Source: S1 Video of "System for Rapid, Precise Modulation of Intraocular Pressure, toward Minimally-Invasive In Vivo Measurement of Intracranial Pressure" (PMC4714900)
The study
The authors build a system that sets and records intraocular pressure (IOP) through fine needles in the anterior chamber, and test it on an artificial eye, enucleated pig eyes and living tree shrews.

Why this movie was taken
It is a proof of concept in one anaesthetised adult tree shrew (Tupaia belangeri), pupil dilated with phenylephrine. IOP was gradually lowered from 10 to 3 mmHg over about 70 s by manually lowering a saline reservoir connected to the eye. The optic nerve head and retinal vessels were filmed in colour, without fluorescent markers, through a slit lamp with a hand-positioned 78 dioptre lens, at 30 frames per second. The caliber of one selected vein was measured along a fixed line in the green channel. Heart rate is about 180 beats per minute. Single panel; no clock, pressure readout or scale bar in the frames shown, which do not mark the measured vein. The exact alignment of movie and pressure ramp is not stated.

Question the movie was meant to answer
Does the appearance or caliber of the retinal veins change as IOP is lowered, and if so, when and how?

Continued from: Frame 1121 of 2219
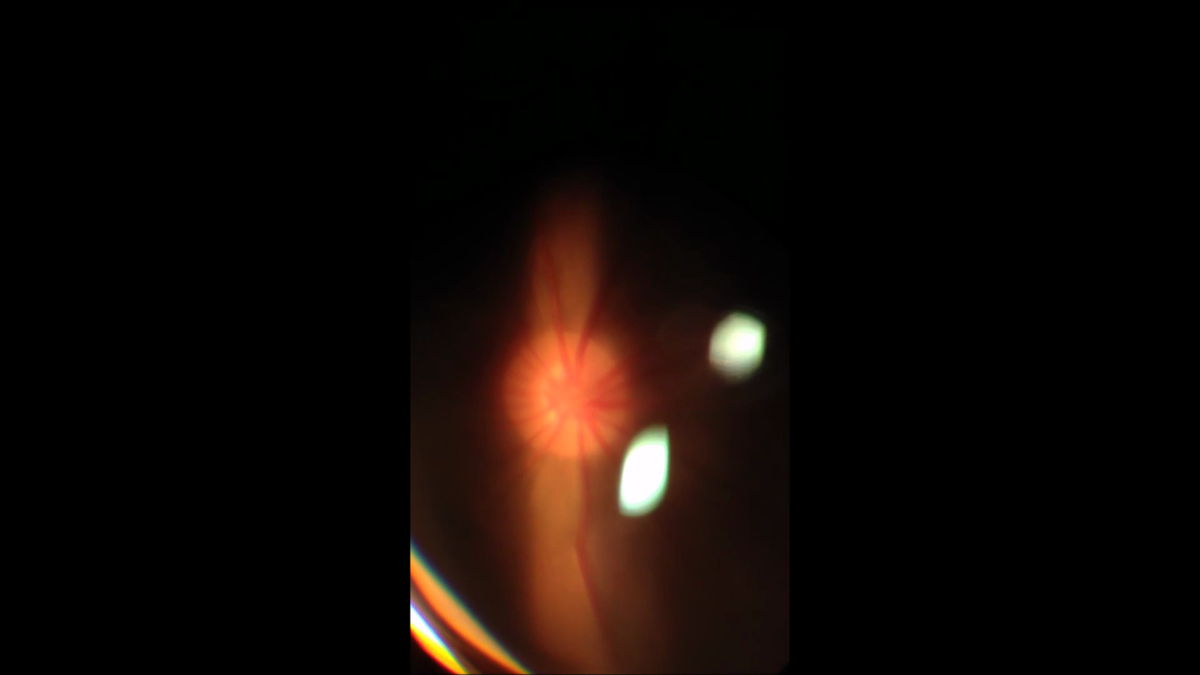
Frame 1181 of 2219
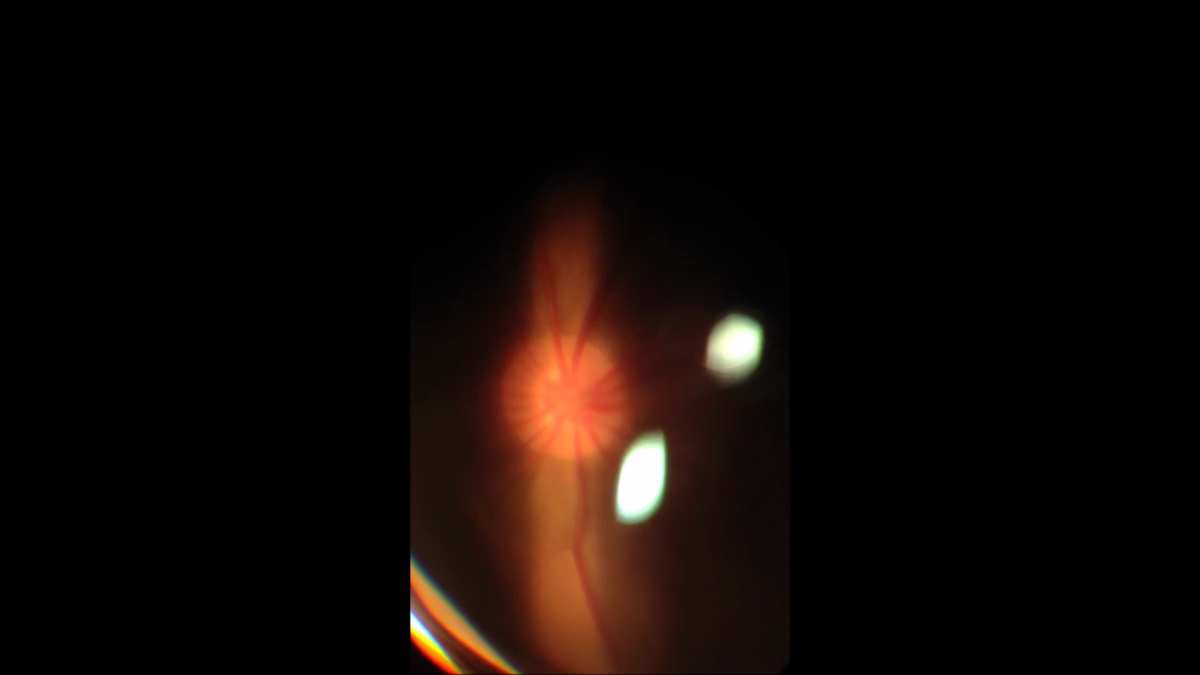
The vein-like trunk opposite the large angled vessel gives up its brief extra filling over these 2 s, about six heartbeats. Its segment crossing the disc returns close to its earlier width and loses part of its extra darkness. The hint of distension was therefore not sustained, as might happen if pressure across this exit's wall lies close to zero, although drifting light could also explain it.

The large angled vessel, plausibly a vein, becomes darker but not broader, both between disc and bend and beyond the bend. The trunk next to the responding one also darkens without broadening. Darkening without widening, as the fundus drifts back into better light, points to recovered contrast rather than added blood, and supports reading the earlier paleness as optical.

If the ramp began with the movie, IOP fell only about 0.2 mmHg here, to near 6.1. No trunk shows secure dilation yet. The views are about one beat apart, so pulsation could be hidden between them.

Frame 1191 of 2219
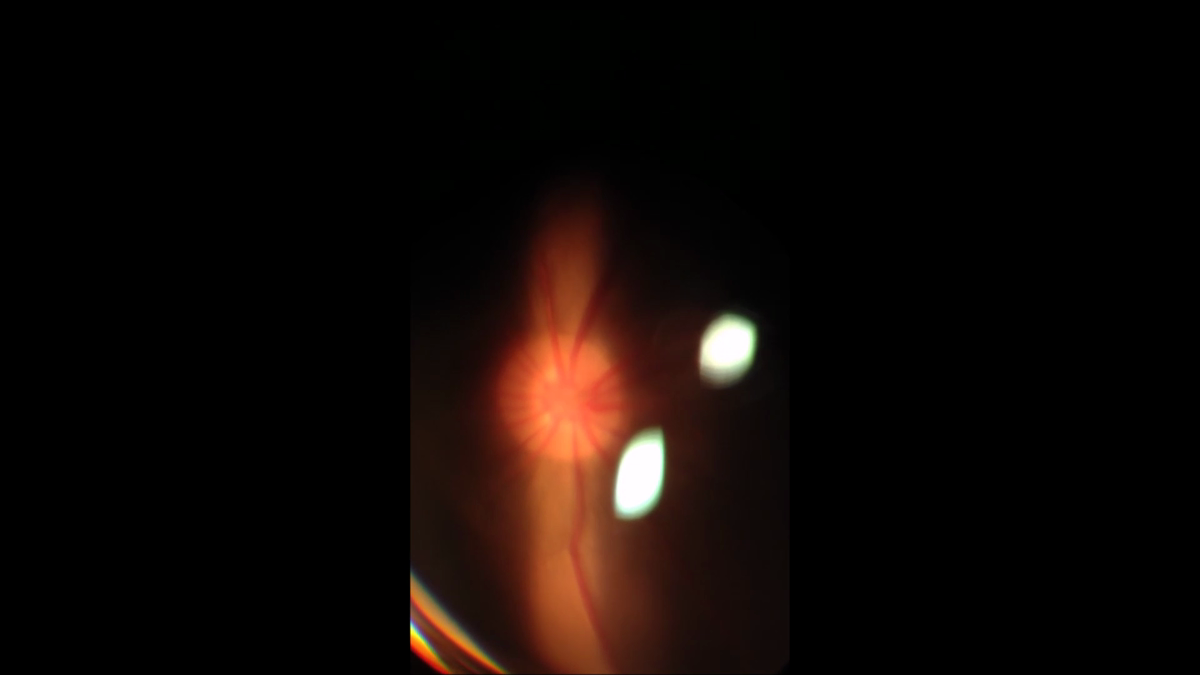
The retinal veins keep their filling through this single heartbeat (about 0.33 s), with no visible pulse. The large angled vessel, plausibly a vein, holds an unbroken blood column from the disc through its bend, and its darker look from the last note is still there at each of the four phases seen. That makes it unlikely to have been one moment of a pulse and fits steady better contrast. The trunks on the opposite side of the disc and the fine rim vessels also stay filled while the fundus drifts slightly.

The faint line meeting the bend stays attached to it as the view moves, which supports a tributary joining there.

If the ramp began with the movie, IOP fell only about 0.03 mmHg, so no response to pressure is expected. Probably the pressure across the walls of these filled segments stays positive throughout the beat, although a small pulse in the unsampled middle could be missed.

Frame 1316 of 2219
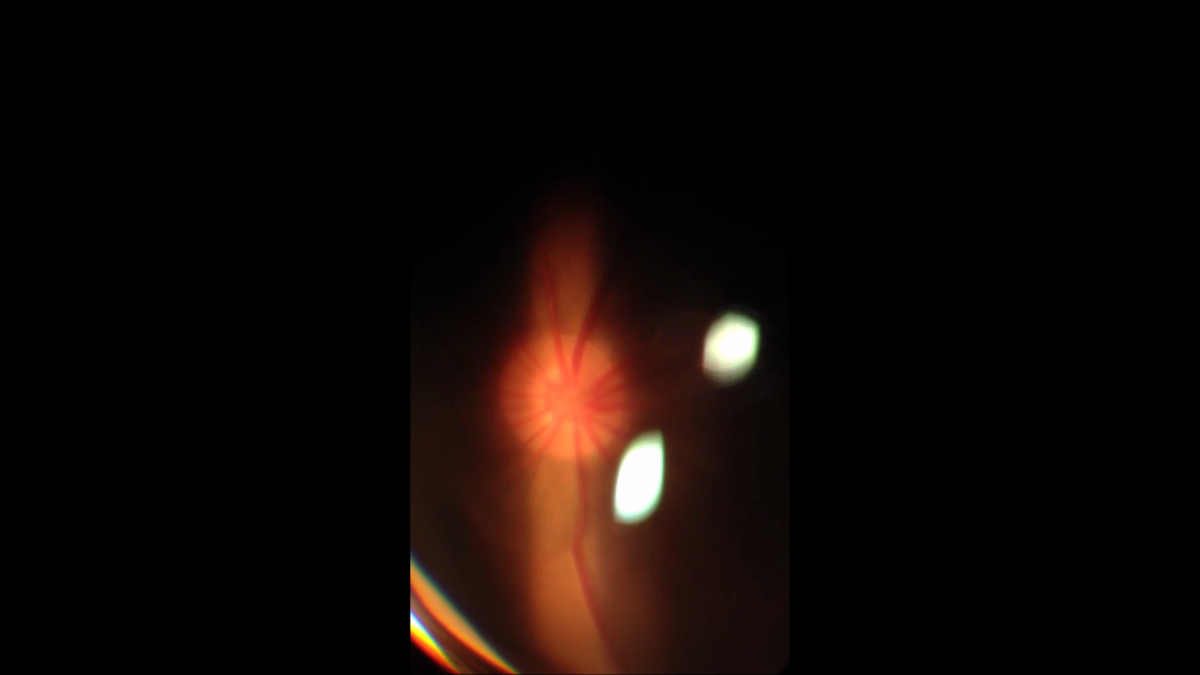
The veins at the disc begin to fill. Over these 4.2 s, about 12 or 13 heartbeats, the vein-like trunk opposite the large angled vessel goes from faint to dark where it crosses the disc, and its width grows by about a fifth. Filling starts near 41 s, ebbs briefly, then rises steadily from about 43 s. Several fine rim vessels and the short stretch of the angled vessel lying on the disc darken with it, while the fine vessels alternating with them hardly change. The trunk's neighbour darkens only slightly.

This alternation makes focus or light a poor explanation, because neighbours share both. Probably the responding vessels are veins and the steady ones arteries, whose higher pressure and stiffer walls make a fall of half a mmHg irrelevant. Beyond the disc the angled vessel does not widen.

If the ramp began with the movie, IOP was near 5.9 mmHg at the first rise and is now near 5.6. Pressure inside these exits has probably stopped falling as fast as IOP, perhaps because downstream pressure supports it, so partly compressed segments are opening. Nothing here identifies that pressure as intracranial.

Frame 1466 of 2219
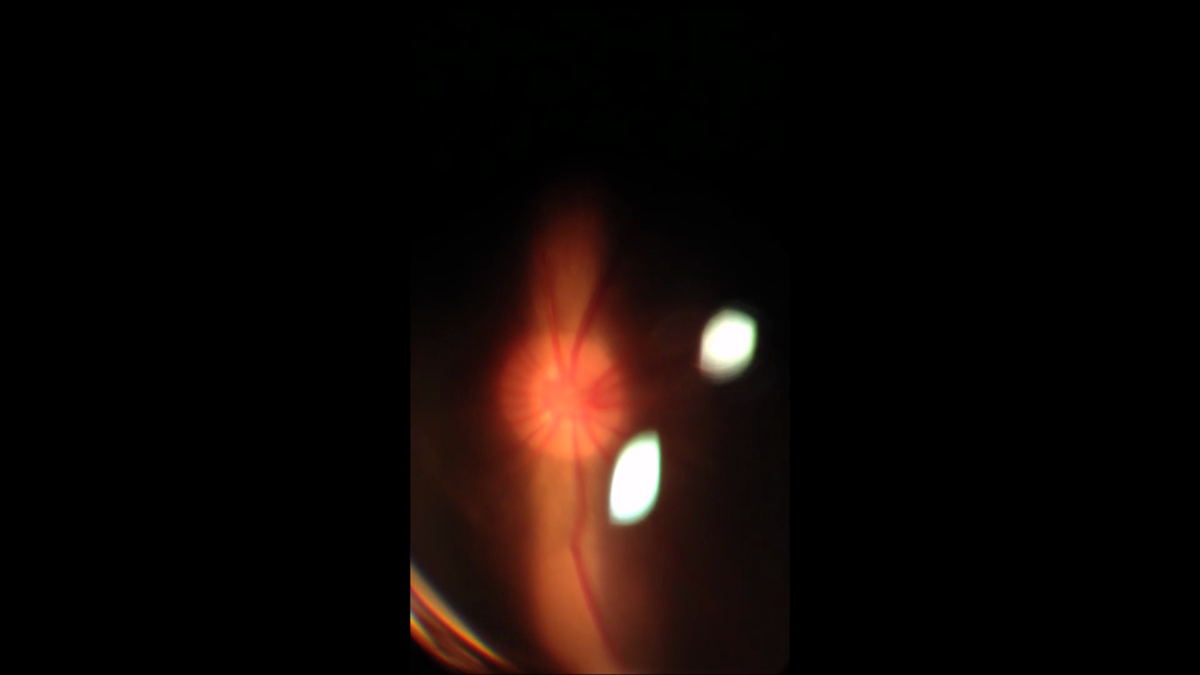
The veins at the disc fill further and then partly narrow again. The exit of the trunk opposite the large angled vessel reaches a peak about 1 s into this 5 s interval, dark and nearly a third wider than in the movie's opening, with a blunt inner end. It then loses most of that gain gradually over the next 3 to 4 s, about ten heartbeats, and ends slim. The rim vessels that had darkened with it, and the angled vessel's stretch on the disc, rise and fade with it. The alternate rim vessels and the neighbouring trunk change far less.

A decline spread over about ten beats is too slow to be one pulse, and its sharing among probable veins argues against a local focus change. Around such a threshold, pressure across the vein wall is near zero, so a small shift in either pressure could refold the exits. Venous or downstream pressure may have dipped, or the hand-lowered reservoir may not have brought IOP down smoothly; neither is recorded.

If the ramp began with the movie, IOP would be near 5.1 mmHg. The angled vessel beyond the disc shows no sustained widening.

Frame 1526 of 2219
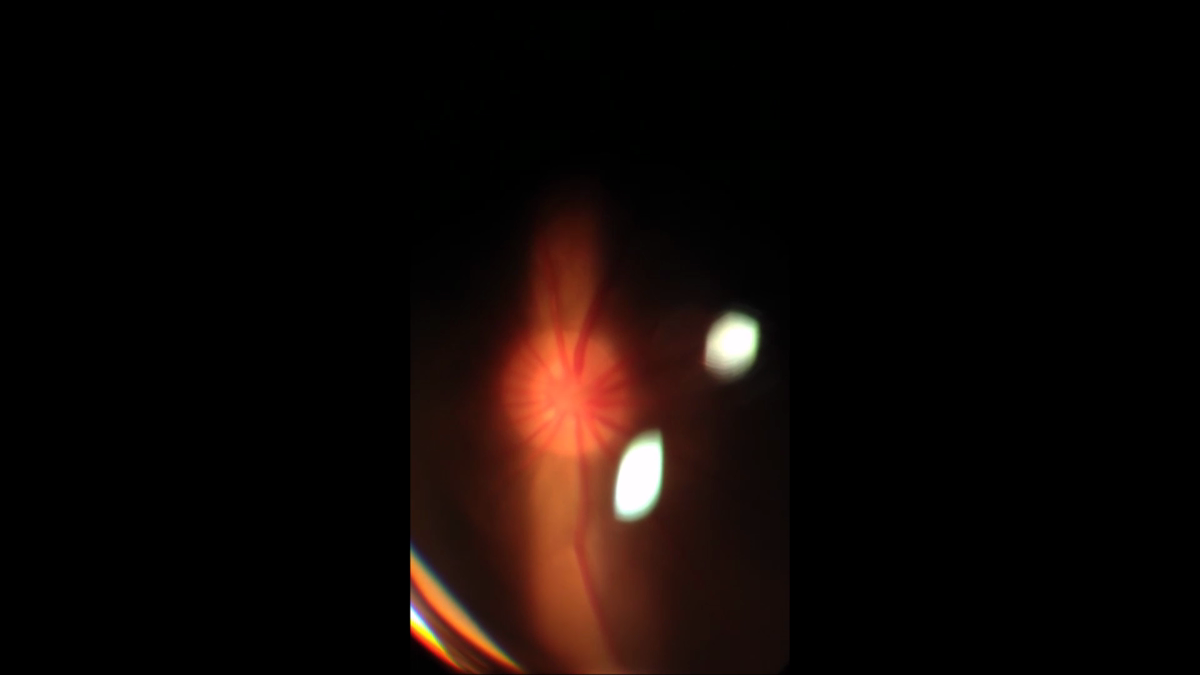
The veins at the disc refill abruptly. Within about 0.7 s at the start of this 2 s interval, roughly two heartbeats, the exit of the trunk opposite the large angled vessel goes from slim to dark and broad, and by the end it is about a third wider than at the start, with a blunt inner end where it probably dives into the nerve. At least two fine vessels on one side of the rim go from barely visible to dark at the same time. The angled vessel's stretch on the disc broadens by about a tenth. The alternate rim vessels and the neighbouring trunk do not broaden.

The fundus shifts during the refill, but vessels side by side respond differently, so focus alone cannot explain it. The response is therefore shared by several probable veins at the disc, where they leave the eye, and largely spares the vessel beyond it. In human eyes, the vein is partly collapsed near the disc centre because the pressure across its wall drops there (PMC12710786); reopening of such a segment would look like this.

If the ramp began with the movie, IOP has fallen from about 5.1 to 4.9 mmHg. Downstream pressure may now exceed IOP often enough to hold these exits open.

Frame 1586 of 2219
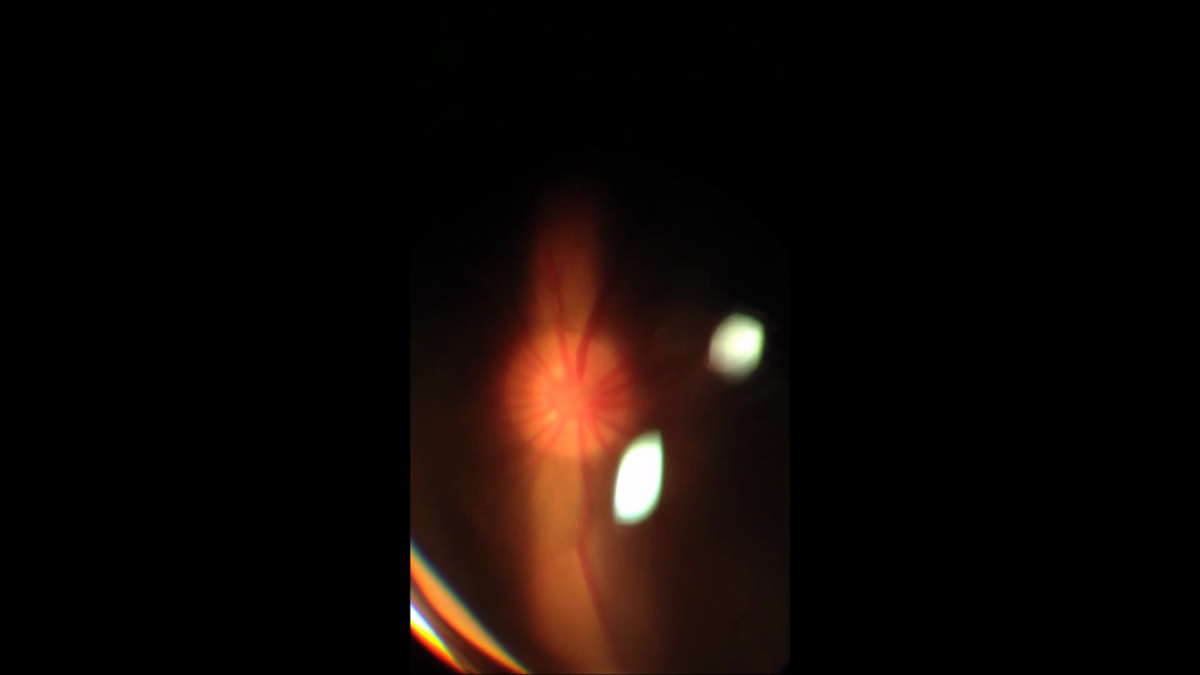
The veins at the disc keep most of their extra blood, with one brief partial setback. Over these 2 s, about six heartbeats, the exit of the trunk opposite the large angled vessel narrows by about an eighth, reaching its slimmest near 52.3 s, and has recovered part of this by the end. The other rim vessels that filled with it pale more strongly at the same moment, and so does the angled vessel's stretch on the disc.

The alternate rim vessels also pale a little, so focus contributes to the loss of contrast. Blur should broaden the exit, however, and it narrows instead, so some of this is probably real. The setback lasts about four beats, too long for a single pulse, and none of the exits returns to its state at the start of the movie. That favours veins close to, but now mostly above, the point where they open.

If the ramp began with the movie, IOP is near 4.7 mmHg, only 0.2 lower. Downstream pressure is probably holding these exits open with little margin. The angled vessel beyond the disc stays filled without clear widening.

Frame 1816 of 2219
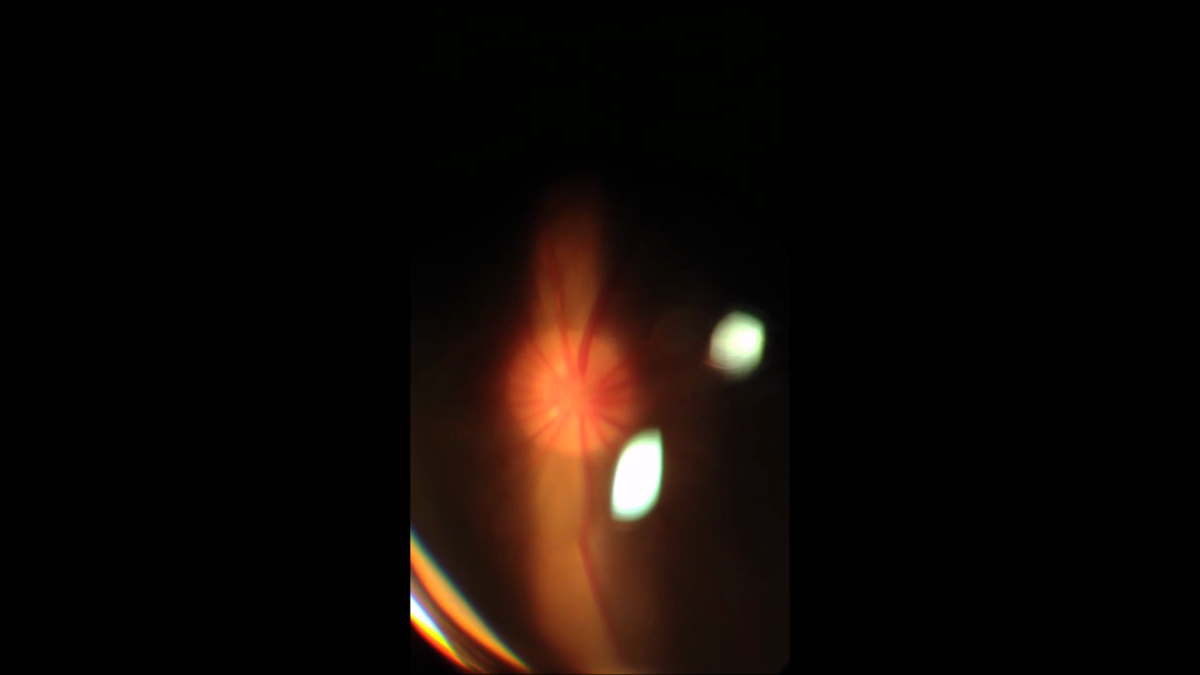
The veins at the disc stay open. Through these 7.7 s, about 23 heartbeats, the exit of the trunk opposite the large angled vessel remains about three times as dark as in the movie's opening at its inner end, and roughly a third wider. It recovers fully from its last slight narrowing and no longer falls back. The rim vessels that filled with it stay dark, while the alternate ones become fainter, which again separates two vessel classes, probably veins and arteries.

Followed through every phase of the beat, the exit shows no rhythmic narrowing near three cycles per second; a swing of more than about 3 to 4% in its width should have stood out. Its fullness is therefore lasting distension, not one phase of a pulse. A vein held well open, with positive pressure across its wall, would be expected to pulsate little.

Beyond the disc, the angled vessel stays continuous and fades and recovers with the light, without clear widening.

If the ramp began with the movie, IOP fell about 0.8 mmHg, to near 3.9. Probably downstream pressure holds the exits open, and their rounded walls now stretch only slowly.

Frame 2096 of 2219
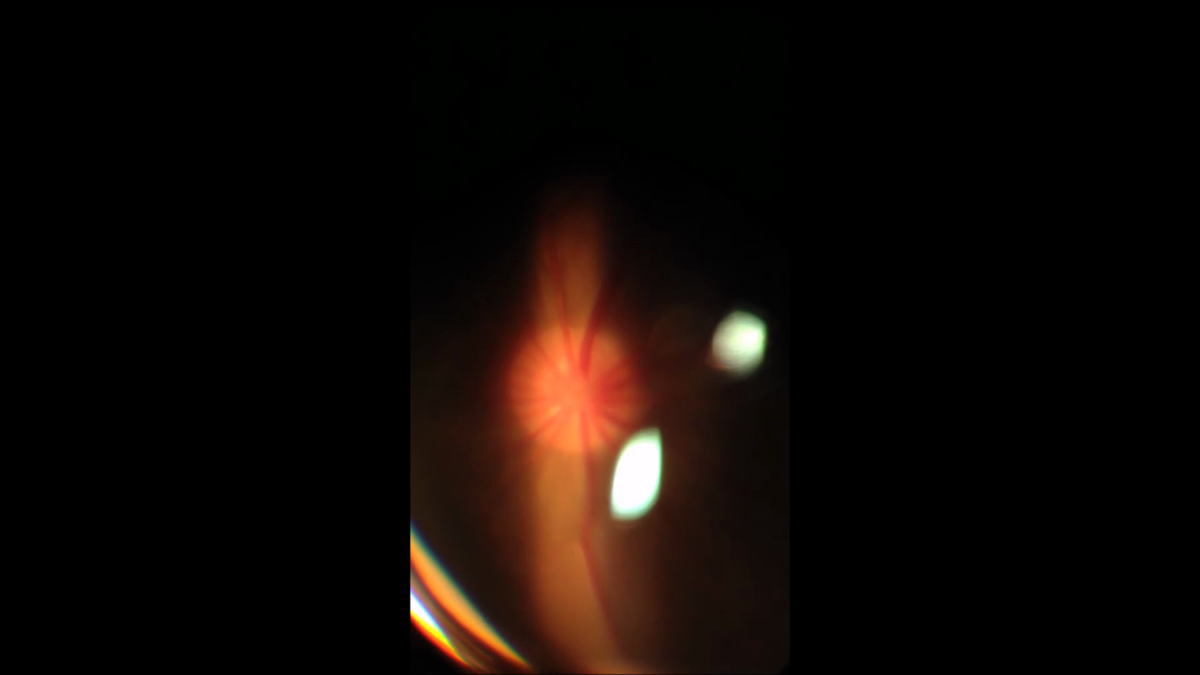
The veins at the disc stay open and widen slightly further. Through about 28 more heartbeats (9.3 s), the exit of the trunk opposite the angled vessel keeps its dark column and blunt inner end, and its width creeps up by a few per cent. The rim vessels that filled with it broaden a little too, while the alternate vessels and the neighbouring trunk, imaged through the same focus, do not broaden overall. Blur therefore does not explain the exit's gain.

No rhythmic narrowing of the exit appears at the heart rate, so it stays open throughout the beat. The angled vessel's stretch on the disc has also widened, by roughly a fifth since the movie's opening, but the part beyond the bend does not clearly follow.

If the ramp began with the movie, IOP has now fallen about 0.9 mmHg more, to its 3 mmHg endpoint. A large early opening followed by slow creep fits a thin-walled vein: unfolding a compressed segment takes little pressure, whereas stretching one that is already round takes more. The pressure that holds it open is probably set downstream, but without recordings neither its value nor its source is shown.

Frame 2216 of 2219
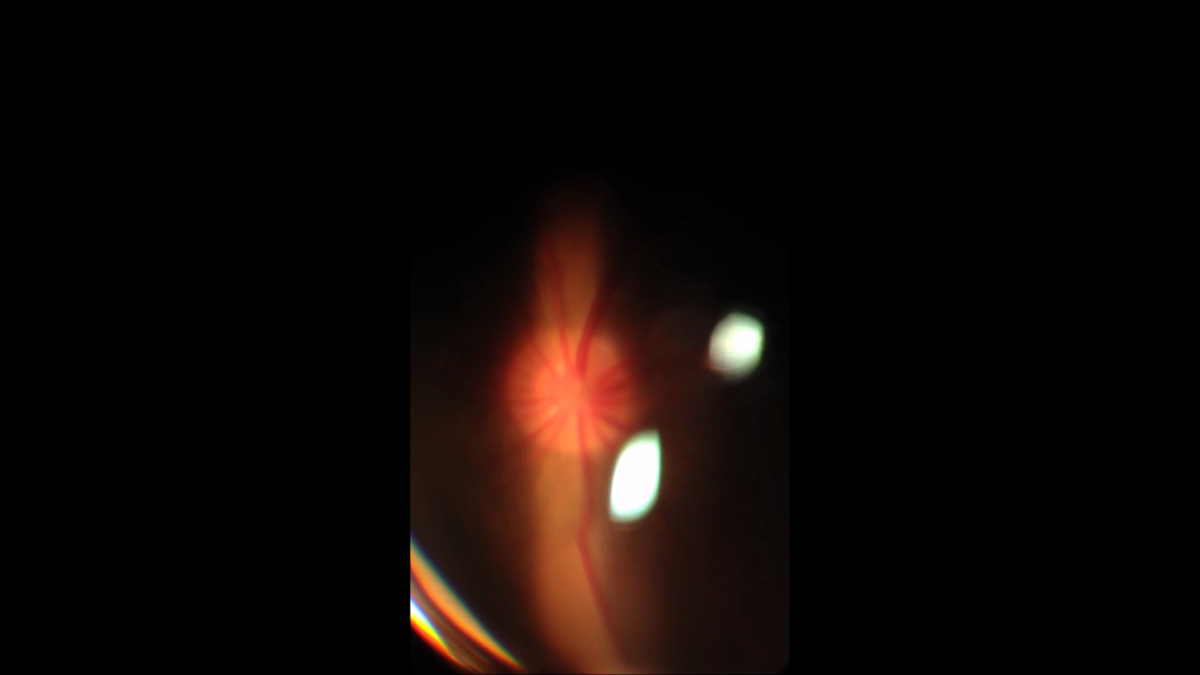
The veins at the disc hold their exits open over these last 4 s, about 12 heartbeats. The exit of the trunk opposite the angled vessel stays dark and broad to its blunt inner end, about 40% wider than when the movie began, and the rim vessels that filled with it stay dark. The alternate rim vessels and the neighbouring trunk also become more distinct in these seconds, so much of the final darkening, including that of the angled vessel from disc through bend, is better contrast as the fundus drifts.

If the movie holds the whole 70 s ramp, its 74 s length allows only about 4 s of delay, so a ramp not yet begun can cover only the opening. On that timing the exits first opened as IOP passed about 6 to 5.5 mmHg, partly closed, and reopened for good near 5, with values up to 0.4 mmHg higher if the ramp started late.

This is probably where downstream pressure stopped venous pressure from following IOP down. That several probable veins opened together while their neighbours did not makes a pressure response more likely than focus. Synchronised IOP and a measured intracranial pressure would be needed to name the threshold.

